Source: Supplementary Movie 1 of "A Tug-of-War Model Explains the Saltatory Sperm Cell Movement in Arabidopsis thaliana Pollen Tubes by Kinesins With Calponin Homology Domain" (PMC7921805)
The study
The authors germinate Arabidopsis thaliana pollen in vitro and use time-lapse microscopy to follow the two sperm cells inside the pollen tube, asking how the cytoskeleton and its motor proteins are involved in their transport.

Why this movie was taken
It is part of the basic description of sperm cell position over time in pollen of a histone 2B marker line (H2B-mTurquoise), with no drug or mutant mentioned. Pollen was trapped between a gel cushion of germination medium and a slide, kept 2 h in the dark at room temperature, then imaged on an inverted epifluorescence microscope. Single panel: grey is apparently bright field, showing the pollen grain and its tube; cyan is the H2B-mTurquoise signal marking the sperm cells, which may not be resolved as two separate spots. The printed clock (h:min:s) runs from 00:00:00 to 00:56:40; with 341 frames this implies about 10 s per frame. Scale bar 30 µm.

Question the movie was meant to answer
How does the position of the sperm cells change over time within the pollen tube?

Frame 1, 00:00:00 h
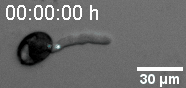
A germinated Arabidopsis pollen grain is a cell carrying other cells: the large vegetative cell builds the tube, and two small sperm cells, with no motility of their own, ride in its cytoplasm. In work on other pollen tubes, growth is confined to the tip, where actin and myosin deliver wall-building vesicles while turgor stretches the new wall. The sperm cells are joined to each other and linked to the vegetative nucleus as a male germ unit, which has to be carried down the tube for double fertilization. The motors and tracks that carry it are less clear, so this untreated tube serves to establish how sperm position normally changes.

Here the vegetative cell has already extended a tube of nearly 40 µm, but the sperm cells are only now leaving the grain. H2B-mTurquoise, which labels chromatin, marks one bright spot in the tube base and a fainter one about 6 µm behind it, just inside the grain's aperture. These are probably the two sperm nuclei passing through in file, the rear one dimmed by the dense grain or lying out of focus. The vegetative nucleus is not identifiable, so its place in the order is unknown. Whether the tube is still growing cannot be judged from one frame.

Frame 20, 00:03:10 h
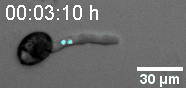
The vegetative cell is growing and carrying both sperm cells out of the grain, but cargo transport and tip growth run at different tempos. Within 30 s the rear sperm nucleus clears the aperture and its H2B-mTurquoise signal matches its partner's, supporting the view that the grain had dimmed it. The pair advances about 6–7 µm in the first minute while the tip adds only about 1 µm, so growth alone cannot account for that movement; active transport or cytoplasmic flow must contribute.

The pair then makes little net progress until about 2:40. The leading nucleus even slips back 1–1.5 µm while the rear one barely moves, shrinking their spacing from nearly 6 to about 4.5 µm, before both move forward again. This suggests a flexible linkage under changing forces, perhaps motors alternating with drag from streaming. Meanwhile the tip keeps extending at roughly 2 µm/min, partly reopening the gap, and the clear region inside the grain changes shape, probably as cytoplasm and vacuole rearrange.

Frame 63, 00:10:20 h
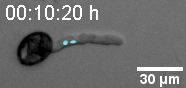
The vegetative cell has nearly stopped elongating, yet it keeps shuttling its sperm cells back and forth, so their movement does not depend on sustained tip growth. The tip adds about 1.5 µm by 4:20, then only about 1 µm over the next six minutes. Meanwhile the pair makes two full swings: it advances nearly 4 µm to 4:10, falls back more than 4 µm by 5:00, regains about 2 µm by 5:30, holds, and falls back another 4 µm by 7:20. It then recovers about 4 µm, ending only 1–2 µm ahead of where it began.

The linkage between the sperm cells flexes throughout: the nuclei close up until their H2B-mTurquoise signals form one clump around 6:00–6:50, then separate to about 5 µm. The clump tilts steeply across the tube and tilts back, and the rear nucleus is rounder and the leading one flatter both before and after. The pair has therefore probably turned and returned without swapping order, although overlap in depth leaves some doubt.

Opposing motors or reversing cytoplasmic flow could produce these excursions. The grain's contents keep rearranging, so the cytoplasm remains active despite slow growth, but these frames cannot separate the two mechanisms.

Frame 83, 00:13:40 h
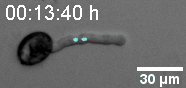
The vegetative cell now carries its sperm cells forward in a sustained run, while its tip resumes slow growth. The pair first jumps about 2.5 µm, slips back nearly 1.5 µm by 11:30, then advances about 6 µm without a visible reversal, fastest around 12:00–12:30 and slowing afterward. The tip barely moves until 11:30 and then adds about 1.5 µm, so the earlier near-stop was a pause rather than arrest. The overlap in timing hints that cargo movement and growth share a cytoplasmic drive, perhaps actomyosin, but one episode cannot establish that. The sperm cells still outpace the tip, closing their distance from it from about 33 to 27 µm.

The H2B-mTurquoise-marked nuclei stay 5–5.7 µm apart and keep their order, consistent with the linked pair being carried as a unit. Their changing outlines and tilt suggest that they turn in transit. Dark strands and clear spaces in the grain keep shifting, probably cytoplasm reorganizing around vacuoles, so bulk flow could contribute alongside motors.

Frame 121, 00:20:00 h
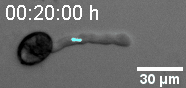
The vegetative cell keeps building tube while its sperm cells oscillate and lose ground, which weakens my earlier suggestion that cargo movement and growth share one drive. The forward run carries the pair nearly 7 µm further by 15:00, then gives way to a retreat of about 8 µm by 16:40, at its fastest 9–10 µm/min. A second advance of 3–4 µm within 30 s is held until 18:10, then followed by a retreat of about 6 µm by 19:30. A small recovery leaves the pair about 2 µm behind where it began. The tip meanwhile adds about 3 µm, somewhat faster in the second half, so its distance from the leading nucleus widens from about 27 to 33 µm.

Retreat this fast is hard to ascribe to elastic recoil alone and probably reflects an active force, either opposing motors or reversing streaming. Both nuclei reverse together and keep their apparent order, as expected of linked cargo. Their spacing shrinks to 2–3 µm during the first retreat, reopens to about 5 µm at 17:00 and settles at 3–4 µm. The H2B-mTurquoise signals merge when closest, probably through close approach and blur rather than nuclear fusion. The grain's shifting strands and clear spaces show continued cytoplasmic motion, but not which force moves the pair.

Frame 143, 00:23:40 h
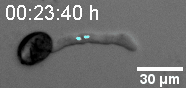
The vegetative cell breaks into a brief burst of growth and turns. The tip barely extends until about 21:40, then the broad apex gives rise to a narrower end that grows about 5 µm in a new, oblique direction by 22:50 and nearly stops again. The wall-delivery zone has probably shifted to one flank, a site set in other pollen tubes by ROP GTPases, calcium and actin.

The sperm cells still follow their own schedule. They advance about 2.5 µm by 20:50, slip back nearly 3 µm by 21:30, rebound 2 µm, and then retreat about 3 µm between 22:00 and 22:40, while the tip is extending fastest. The leading nucleus is left nearly 40 µm behind the tip. The pair then recovers 5–6 µm, mostly after 23:00, when growth has stalled. This opposed timing again argues against growth simply towing them.

The leading nucleus makes the larger moves: it falls back farther, closing the gap to about 3 µm, then advances while its partner stays put, reopening the gap to 5–6 µm before both run forward. The force may therefore act mainly on the front cell, or through an unseen vegetative nucleus ahead, with the rear cell pulled along by their linkage; uneven streaming could look similar.

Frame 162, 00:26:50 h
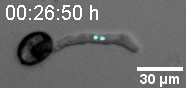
The vegetative cell moves its sperm cells about 10–11 µm down the tube in two quick bursts, probably deeper than before. The pair runs about 6 µm within the first 30 s, peaks at 24:20, slips back about 4 µm by 25:10, then advances more than 9 µm by 26:10 before giving back about 1 µm. The tip hardly moves until 25:20 and adds only about 1.5 µm afterward, so the first burst needs no growth at all. The leading nucleus closes its distance from the tip from about 33 to 25 µm.

Both H2B-mTurquoise-marked nuclei start each burst together, and from 25:50 the rear one gains slightly. This weakens my suggestion that force acts mainly on the front cell; motors on both cells or flow around them would fit better.

The grain's clear spaces have widened, and uneven texture appears in the tube base. The vacuole is probably expanding as cytoplasm shifts, so bulk flow may assist the pair.

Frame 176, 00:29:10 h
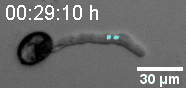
The vegetative cell is now both elongating briskly and driving its sperm cells forward, which is the clearest overlap of the two processes so far. The pair hardly moves for the first 20 s, then travels about 9 µm with no visible reversal. It goes fastest between 27:10 and 28:00, slows to about 2 µm/min, and picks up again at the end. The tip adds about 5 µm along its new oblique course at a steadier pace, so the sperm cells gain only about 3 µm on it, ending about 22 µm behind. A stronger actomyosin drive could serve both processes, but the sperm cells move in pulses while growth does not, so their coupling is loose at most.

The H2B-mTurquoise-marked nuclei settle about 5 µm apart and advance together, again as expected of linked cargo acted on together.

At the tube base, fine strands increasingly border a clear space, probably a vacuole lined by thin cytoplasm. Cytoplasm may therefore be shifting tipward and helping carry the pair.

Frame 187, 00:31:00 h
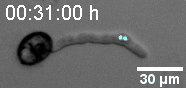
The vegetative cell keeps driving its sperm cells tipward while tube growth falls off again, so the overlap I noted last time was brief. The pair creeps only about 1 µm until 29:50, then runs forward without a visible reversal, the leading nucleus gaining nearly 5 µm and the rear one about 6 µm. The tip adds only about 1–1.5 µm, mostly before 30:00, and the leading nucleus closes to about 18 µm behind it.

The rear H2B-mTurquoise-marked nucleus gains on its partner, shrinking their spacing from 5 to about 3 µm, mostly as the leader enters the bend. A rear cell merely towed by the linkage should not catch up, so it is probably pushed by flow or moved by motors of its own; the bend may also slow the leader.

The fine inner strand at the tube base vanishes by 29:50, probably a transvacuolar strand that moved or dissolved, while the grain's dense cytoplasm draws into thicker strands and a rounded mass. The run continues after that strand is lost.

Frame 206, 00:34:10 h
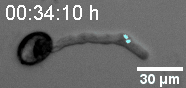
The vegetative cell's tipward run stalls where the tube bends, and there the linked sperm cells turn over, so that they probably exchange places. The pair slips back about 1.5 µm by 31:50. Its axis, lying nearly along the tube at 31:40, then swings steeply across it at 32:00, tips past the perpendicular by 32:10 and lies along the tube again by 32:30, about half a turn in 50 s. The nuclei's shapes agree: the taller one trails at 31:20 and leads at 32:40. The H2B-mTurquoise signals almost merge in mid-turn, at about 2 µm, then separate to about 4 µm, so the linkage holds and lets the pair pivot. With two similar nuclei and 10 s between frames, the exchange is likely rather than proven. The turn happens with little net travel, so unequal forces on the two cells probably drive it; streaming that turns at the bend, or separate motors on each cell, could supply them.

The pair next advances about 3 µm into the bend and keeps rotating the same way. It ends about 3 µm apart and tilted steeply across the new tube axis, the leader about 17 µm behind the tip. The tip adds 1–1.5 µm, mostly after 32:40.

In the grain, the dense cytoplasm gathers beside the aperture while the strands dividing the clear spaces disappear, leaving one large space at the far side, perhaps through vacuole merging. A strand at the tube base reappears by 33:40, so the earlier one may simply have moved out of focus.

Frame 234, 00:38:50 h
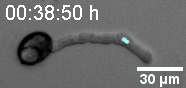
The vegetative cell has switched its sperm cells from a tipward run back to shuttling, now around the bend, while the tube goes on growing slowly. The pair retreats nearly 3 µm by 35:40, springs forward 5–6 µm within the next 50 s, then drifts back about 3 µm in slower steps. The tip meanwhile adds about 3 µm fairly steadily, so the leading nucleus falls from about 17 to 20 µm behind it. Passing the bend therefore does not commit the pair to forward transport.

The sperm cells pack tightly: their H2B-mTurquoise signals merge from 35:00 and at 37:20 form one compact spot, probably through overlap in depth. By 38:50 they are stretched along the tube again, so the linked pair probably turns as it moves.

In the grain, the dense mass swings about and then spreads out, while a dark strand again walls off a rounded vacuole. My suggestion of lasting vacuole fusion now looks doubtful; the strands may simply have moved. Such continual streaming could help reverse the pair, alongside opposing motors.

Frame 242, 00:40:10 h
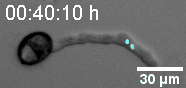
The vegetative cell turns its sperm cells tipward again while its growth picks up. The tip adds about 4 µm in 80 s, most of it after 39:20, against about 3 µm over the previous 4 min 40 s. The leading nucleus also advances about 4 µm, so it stays about 20 µm behind the tip. That match could reflect cytoplasm moving forward with the growing apex, but earlier mismatches make a fixed coupling unlikely.

The linked pair stretches before it travels: the merged H2B-mTurquoise signal resolves into two nuclei by 39:20, and the leader pulls ahead while its partner hardly moves. Their spacing grows from under 3 to about 5 µm by 39:40, then the rear nucleus follows and slightly closes the gap. This fits towing through a flexible linkage, unlike the episodes when the rear cell gained, so the balance of forces on the two cells probably varies.

In the grain, the curved strand beside the vacuole straightens into a taut-looking band by 40:00, then dense cytoplasm thickens next to it. Streaming therefore continues, and may contribute.

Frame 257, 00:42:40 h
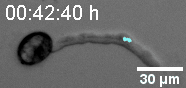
The vegetative cell reverses its sperm cells again, so the last advance was another excursion rather than a committed run. The pair creeps about 2 µm tipward until 41:20, then is driven back about 4 µm in the next 30 s and roughly 2 µm more by 42:20, before recovering about 1 µm. It ends about 4 µm behind where it began, back in the bend.

The H2B-mTurquoise-marked nuclei close from nearly 5 to about 3 µm apart, and their signals join. The rear nucleus gains before the reversal; during the retreat the leader falls back somewhat farther. The rear cell therefore need not tow its partner backward; flow or motors probably act on both.

Inside the tube, fine lines along the shank now border a long clear channel, probably an elongated vacuole or cytoplasmic strands. In the grain, a strand again divides the clear space by 42:20. Streaming could help drive the retreat. The apex has reached the scale bar, so growth can no longer be measured reliably.

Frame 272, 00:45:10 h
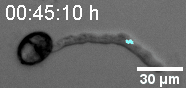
The vegetative cell keeps shuttling its sperm cells around the bend, now in shorter swings. The linked pair advances about 2.5 µm by 43:30, drifts back just over 3 µm by 44:40, then regains nearly 3 µm in the last 30 s, finishing only about 2 µm ahead. The H2B-mTurquoise signals stay joined and the nuclei remain about 2–3 µm apart, so both cells reverse together, with little sign of one towing the other. Opposing motors or reversing flow remain equally plausible.

The tube still elongates: its end emerges beyond the scale bar at about 44:40, though the bar hides the details of the rate.

The grain's cytoplasm remodels within tens of seconds. Fine strands crossing the clear space at 43:00 are gone by 43:30, and a thick band walls off a rounded vacuole by 44:40. The pale channel along the middle of the tube darkens again by 43:30, so it was short-lived. At the tube base, by contrast, fine strands border a clear space from 44:10, widest near 45:00, probably a vacuole extending out of the grain or coming into focus. It opens around the time the pair turns tipward, but that coincidence does not show that it pushes them.

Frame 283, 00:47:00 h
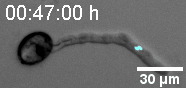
The vegetative cell breaks out of its short swings and moves the sperm cells about 7 µm tipward in steps, past the bend into the obliquely growing part of the tube. The pair covers about 5.5 µm by 45:50, nearly stops until 46:40, then gains almost 2 µm more. It pauses without a clear retreat, so the forward drive here may weaken or be balanced by drag rather than reverse.

The H2B-mTurquoise signals stay joined, but the pair tilts across the new tube axis, suggesting that it pivots in transit while staying linked. The tube's dark outline extends farther past the scale bar, supporting continued growth, though its rate remains hidden.

In the grain, the thick band beside the vacuole breaks down by 45:50 and the dense cytoplasm gathers into a mass near the aperture, while a strand-bordered clear space reopens at the tube base. The cytoplasm therefore keeps rearranging through both run and pause; streaming may help carry the pair, but visible activity alone does not predict its advance.

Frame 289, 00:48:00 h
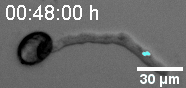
The vegetative cell resumes its stepwise drive, carrying the linked sperm cells about 6 µm farther down the oblique part of the tube without a visible reversal. The pair moves at about 8–9 µm/min for the first 30 s, slows over the next 20 s and barely moves in the last 10 s. The earlier halt was therefore a pause within forward transport, as if the driving force had weakened or met more resistance.

The H2B-mTurquoise signals stay joined and tilted across the tube axis throughout, so both cells travel as one unit without needing to line up in file. Force probably acts on the pair as a whole, through motors or surrounding flow.

In the grain, the strand crossing the clear space is lost by 47:30 and the dense cytoplasm settles into a crescent at the aperture, beside one large, probably vacuolar space. The strands at the tube base also fade, and a dark patch, perhaps clustered organelles, appears at the bend. Vacuole expansion could push cytoplasm tubeward and assist the run, but growth, hidden by the scale bar, cannot be compared.

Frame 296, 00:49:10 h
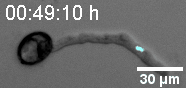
The vegetative cell reverses its sperm cells again, so the near-stop at 48:00 preceded a turnaround rather than another pause within forward transport. The linked pair barely moves for 10 s, is driven back nearly 4 µm toward the bend by 48:40 (7–8 µm/min), then drifts back another 1–1.5 µm by 49:10. This cancels most of the last advance. The fast retreat nearly matches the earlier forward speed, so backward movement is probably actively driven, by opposing motors or a returning cytoplasmic stream, rather than elastic recoil alone.

The H2B-mTurquoise signals stay joined while the pair swings closer to the tube axis, probably as drag or pulling on one end turns the linked cells.

In the grain, the dense crescent loosens, and by 49:00 a dark band arches over a rounded, probably vacuolar space. This remodelling again accompanies a reversal, but it has also accompanied advances, so it does not reveal which force moves the pair.

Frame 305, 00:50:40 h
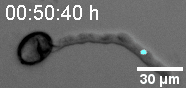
The vegetative cell turns its sperm cells tipward again, but much more gently than it drove them back. The pair finishes the retreat with about 0.5 µm more by 49:20, then regains nearly 4 µm in small steps separated by near-stops, averaging about 3 µm/min against 7–8 µm/min for the fast retreat. Such stepping could come from intermittent motor engagement, or from weak flow working against drag.

The sperm cells also draw together: their elongated joint H2B-mTurquoise signal, about 5 µm long, rounds into a single spot of about 4 µm by 50:10 and stays compact. The linked pair has probably swung so that one nucleus overlaps the other in depth, as at 37:20, and it advances in that orientation.

In the grain, the arch around the clear space breaks by 49:40 and dense cytoplasm clumps near the aperture. From 50:10 a dark strand runs through the aperture into the tube base, thickening by 50:40, probably cytoplasm threading between vacuolar spaces. It gives streaming a possible path between grain and tube, though its flow direction is not visible.

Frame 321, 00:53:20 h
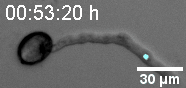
The vegetative cell holds its sperm cells almost in place, then moves them tipward again, so the gentle advance I described last time had stalled rather than become a sustained run. The linked pair barely moves until 51:10, slips back about 1 µm by 52:00, then gains about 4 µm. It moves fastest between 52:30 and 53:00, at roughly 6 µm/min, and ends about 3 µm ahead. It also shifts 1–2 µm toward the inner flank of the tube, perhaps into a different cytoplasmic lane or onto other tracks, though drag could displace it too.

The H2B-mTurquoise signal stays one compact spot through stall, slip and advance, so the nuclei probably remain overlapped in depth, with no sign of one cell towing the other.

At the tube base, the strand through the aperture borders a rounded clear space until about 52:10, while the pair stalls and slips. That space then narrows and the texture becomes more granular, but a strand still crosses the aperture at 52:50–53:00, during the fastest movement. Dense cytoplasm gathers at the grain's aperture by 53:20. The strand is therefore present during stall and run alike, so it may carry streaming without deciding when or which way the pair moves.

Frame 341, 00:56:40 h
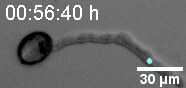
The vegetative cell ends the movie with its sperm cells far down the oblique part of the tube, after one more hesitation and short run. The linked pair makes no tipward progress until 54:30, shifting about 1 µm toward the inner flank, then advances 3–4 µm. It peaks near 4 µm/min between 55:00 and 55:30 and almost stops by 56:40.

The compact H2B-mTurquoise signal narrows and stretches along the tube at 55:00, as the run begins, then rounds up again. The overlapped pair therefore probably turns or is briefly pulled lengthwise as force builds.

A dark tube end now shows beyond the scale-bar label, supporting continued growth and placing the apex at least 25 µm ahead. Over nearly an hour the sperm cells have thus kept behind the extending tip through bursts, pauses and reversals. In the grain, a dark band again arches over the clear space at 56:10, so cytoplasm still rearranges; motors and streaming remain unseparated.

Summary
The vegetative cell builds the pollen tube at its tip and carries two linked sperm cells, which have no motility of their own, in its cytoplasm. At 00:00 they are leaving the grain, and by 03:10 both are in the tube. They then shuttle: two swings by 10:20, a run to 15:00, retreats by 16:40 and 19:30, and a large advance at 23:00–31:00 that stalls at the bend. There the pair turns over at about 31:50–32:30, and the two cells probably exchange places. Shuttling around the bend lasts until 45:10. Stepwise advances to 48:00, a fast retreat to 49:10 and slower gains leave the pair far down the oblique segment at 56:40.

The tip grows unevenly, nearly stopping at about 4–11 min and turning in a burst at about 21:40–22:50. From about 40 min the scale bar hides most of its growth, although its end reappears beyond the bar by about 44:40. Sperm movement often mismatches growth, so towing by the tip cannot explain it. Motors on cytoskeletal tracks, reversing cytoplasmic streaming or both probably drive it. In other work on Arabidopsis, actomyosin streaming contributes to the back-and-forth motion of the male germ unit, while microtubules and kinesins keep it from drifting (PMC11211427). This movie labels neither tracks nor motors.

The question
The movie answers this clearly for this tube, but only partly in general. The sperm cells move from the aperture to about 70 µm down the tube, through bursts, pauses and reversals. The leading nucleus starts about 34 µm behind the tip (00:00), falls nearly 40 µm behind as the tip turns (22:40), closes to about 17 µm (34:10), and ends roughly 26 µm behind (56:40). The pair therefore follows the growing tip at a fluctuating distance, without a fixed separation. Clear reversals include 4:10–5:00, 6:20–7:20, 15:00–16:40, 18:10–19:30, 24:20–25:10, 41:20–42:20 and 48:00–49:10. Position within the pair is not fixed either. One tube cannot show how typical this is, late tip distances are approximate, and overlapping nuclei hide individual positions.

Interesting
The linked pair makes about half a turn in 50 s at the bend, passing through the perpendicular, and the nuclei's shapes exchange ends. Which sperm cell leads is therefore probably not fixed by the linkage. I am fairly confident of the turn, less of the identities, and later overlap, as at 37:20, could hide more exchanges. Differently coloured sperm cells and a vegetative nucleus marker would settle it.

Retreat can be as fast as many advances: 9–10 µm/min at about 15:20–15:40, and 7–8 µm/min at 48:10–48:40. This could mean active backward transport or reversing streaming. I am confident of the reversals, not their cause. Tracking sperm cells alongside organelles and labelled actin or microtubules, with acute drug treatment, could separate these.

The nuclei, 5–6 µm apart early on, mostly form one joined signal after about 34 min, except at about 39:20–41:20, and a compact spot from 50:10. Because they separated again to 5 µm at 39:40, rotation in depth is more likely than permanent shortening of the linkage at that stage; for the last minutes I am unsure. Three-dimensional imaging with a sperm membrane marker would tell.

The grain's clear area roughly doubles or more, mostly after about 26 min, while strands around it repeatedly form and vanish. Vacuole expansion may displace cytoplasm into the tube and assist transport. I am fairly confident of the expansion, not of its role. A tonoplast marker, plus osmotic or vacuole mutants, could test it.

